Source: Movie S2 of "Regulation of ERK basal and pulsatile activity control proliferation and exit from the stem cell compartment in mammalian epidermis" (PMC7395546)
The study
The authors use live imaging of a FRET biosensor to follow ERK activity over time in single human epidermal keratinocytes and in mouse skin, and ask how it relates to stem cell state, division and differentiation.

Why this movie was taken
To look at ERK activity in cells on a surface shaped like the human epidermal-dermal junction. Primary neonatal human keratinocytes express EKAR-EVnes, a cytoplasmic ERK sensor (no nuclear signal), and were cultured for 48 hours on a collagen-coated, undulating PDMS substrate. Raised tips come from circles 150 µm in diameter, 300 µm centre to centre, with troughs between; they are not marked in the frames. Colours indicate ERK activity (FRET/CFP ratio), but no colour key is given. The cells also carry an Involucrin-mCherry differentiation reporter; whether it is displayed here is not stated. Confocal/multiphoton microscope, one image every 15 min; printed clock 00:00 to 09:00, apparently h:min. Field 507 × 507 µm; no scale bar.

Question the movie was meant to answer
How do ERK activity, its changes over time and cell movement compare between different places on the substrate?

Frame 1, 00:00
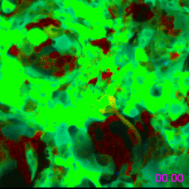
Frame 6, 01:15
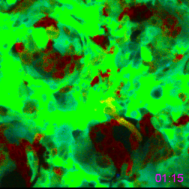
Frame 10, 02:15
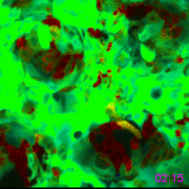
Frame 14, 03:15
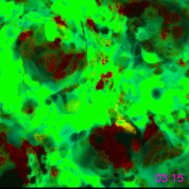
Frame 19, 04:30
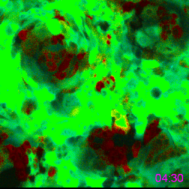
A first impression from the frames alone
Keratinocytes of one patch sector shift together along the rim for about four to five hours, then travel back. Frames: the outer left rim cell moves up and along the rim by roughly 50 µm (by eye) until about 04:15-04:30. It then retraces its path and is close to its starting place by 09:00. The saturated cell and cap-like cell move the same way, then back, turning between about 04:30 and 05:45. The inner lump turns at about 05:30. The dark round body in the gap hardly moves, so stage drift does not explain this. The lower rim strip moves one way and does not return, so this is not rigid rotation of the whole patch. Established: confined epithelial islands can rotate, swirl and reverse. Inference: the sector may shear and recoil elastically, or take part in a slow collective oscillation set by the raised circle. The notes count path length and average speed, which hide a reversal. This bears directly on how motility depends on position.

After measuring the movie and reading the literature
Skin cells on one bump swing there and back
On one artificial skin bump, four neighbouring human skin cells or cell groups slid about 50 µm the same way around the rim for four to five hours and then turned back, but only one of the four returned to its starting place.

What cannot be tested comes first: the file has no depth, no perturbation, one clear tip and one cycle, so the cause is open.

Human keratinocytes were filmed for nine hours on a rubber surface of raised tips. Fig. 5D of the paper shows that the upper-left patch is one tip. There, four of four named features slid clockwise around the tip, reached their extreme angle between 04:00 and 04:45 and turned back. Angular velocities of the three continuously tracked features correlate at 0.62-0.89. Sector flow gives 41 degrees clockwise by frame 18 and 8 net at the end. Two bodies in the gap stayed within 4 µm, which excludes stage drift.

The first reading needs narrowing. Only one of four, the rim cell, returns to its place (3 µm from start). The others end 25-39 µm away and farther out. The inner lump fits least well: it had nearly stopped in angle by frame 13 and turns clockwise again at the end. Backward tracking closes cleanly for the rim cell only. The return is not confined to the sector: 8 of 12 sectors turn counter-clockwise in the last three hours, the other four at noise level. Optical flow drifted about 6 px at a static body, so small values carry no weight.

Returning tracers make up 49 of 101 in this quadrant, against 7 of 224 and 0 of 116 on two other tips; but 38 of 380 elsewhere also return, and the lower-left tip shows a weak sign change. The motion is strongest here, not proved unique to it. In a flat colony 0 of 61 returned, but that colony was expanding, and only two of our four features pass that criterion.

I favour active collective flow that flipped once (about 55%). The return gains speed for two hours, which fits simple recoil poorly, but no recoil model was fitted. An upper layer sliding over the tip remains possible, since flow extends beyond the rim. "Oscillation" goes beyond one cycle. ERK timing cannot be judged because the display colours look clipped.

The paper reports only lower average motility on tips, and its two traced cells on this tip lie inside it. The nearest paper I opened, on the same substrates, noted a "push and pulling pattern", mainly at bases. Reversals of epithelial rotation are known. What is left as new is one measured reversal around one tip.

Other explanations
1. Passive elastic recoil of a sheared sector: about 20%. For: rim cell returns within 3 µm. Against: return starts slowly and gains speed over 2 h, while simple recoil is fastest at first; 3 of 4 features end 25-39 µm away. No recoil model was fitted, and a slowly released load could also start slowly.
2. An upper layer or outside stream sliding over the tip (the sheet is multilayered): about 17%. For: an annulus outside the printed rim turned 16 deg clockwise and back; keratinocytes sliding over one another were seen on such substrates. Against: the inner lump turns at a similar time, though less cleanly. No z data.
3. Optical-plane shift on a dome: about 5% for the tangential motion; it could add to the outward part. Radial flow differs in sign between tips (+4.9 px upper left, -1.2 lower).
4. Independent cells or swapped identities: about 3%. Against: correlations 0.62-0.89 and the sector flow; backward tracking supports only the rim cell cleanly.
5. Stage drift: excluded by gap bodies held within 4 µm.
ERK-linked turn: cannot tell. The rim cell sits at the top of the colour scale and the bright cell has one identical colour in all 10 sampled frames, consistent with clipping.

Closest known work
Nearest opened: PMC6401207 (same substrate family and cell type, ref. 39 of the paper): more movement on bases than tips, "resembling a push and pulling pattern", cells sliding over one another, movement largely ceasing at confluence. Left as new: a measured single reversal around one tip's rim with timing. Its movies were not seen, so they may show the same.
PMC9943890 (opened): T84 colony rotation; its introduction cites direction switches linked to cell division. Flat, other cell type.
PMC4686989 (opened): simulated confined rotation; synchronous division reverses it in about 60% of runs.
PMC10039078 (opened): rotating spherical tissue; no match for reversal or oscillation.
PMC6904747 (opened): optical-flow speed in flat human keratinocyte colonies; matched passages report no reversal.
PMC6697349, Sustained oscillations of epithelial cell sheets: could not be opened; title seen in a check. Possibly closer than all the above; untested.

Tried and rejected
Stage drift; spliced frames; centre-choice artefact. Phase correlation in rectangles mixed moving cells, so objects were tracked.
Against a tip-specific effect: tracers that moved >10 px and came back to <60% were 49 of 101 in the upper-left quadrant of this tip, 5 of 184 in its other quadrants, 7 of 224 on the upper-right tip, 0 of 116 on the lower tip, but also 38 of 380 elsewhere. Tracers are not independent. The lower-left tip was not in that test.
Other tips, clockwise px by thirds: upper left 2.7, -0.9, -6.3; upper right -0.6, -2.4, -3.9; lower 1.7, 0.9, 1.5; lower left 1.8, 1.1, -1.5, a weak sign change not counted as a repeat but not excluded.
Flat comparison S1: 0 of 61 (70 long tracks from 181 nuclei). By the same criterion only 2 of the 4 features here pass (rim, cap; saturated cell just fails, lump fails), and S1 expands, so it is a weak control.
Against the flow: about 6 px spurious drift at a static body.

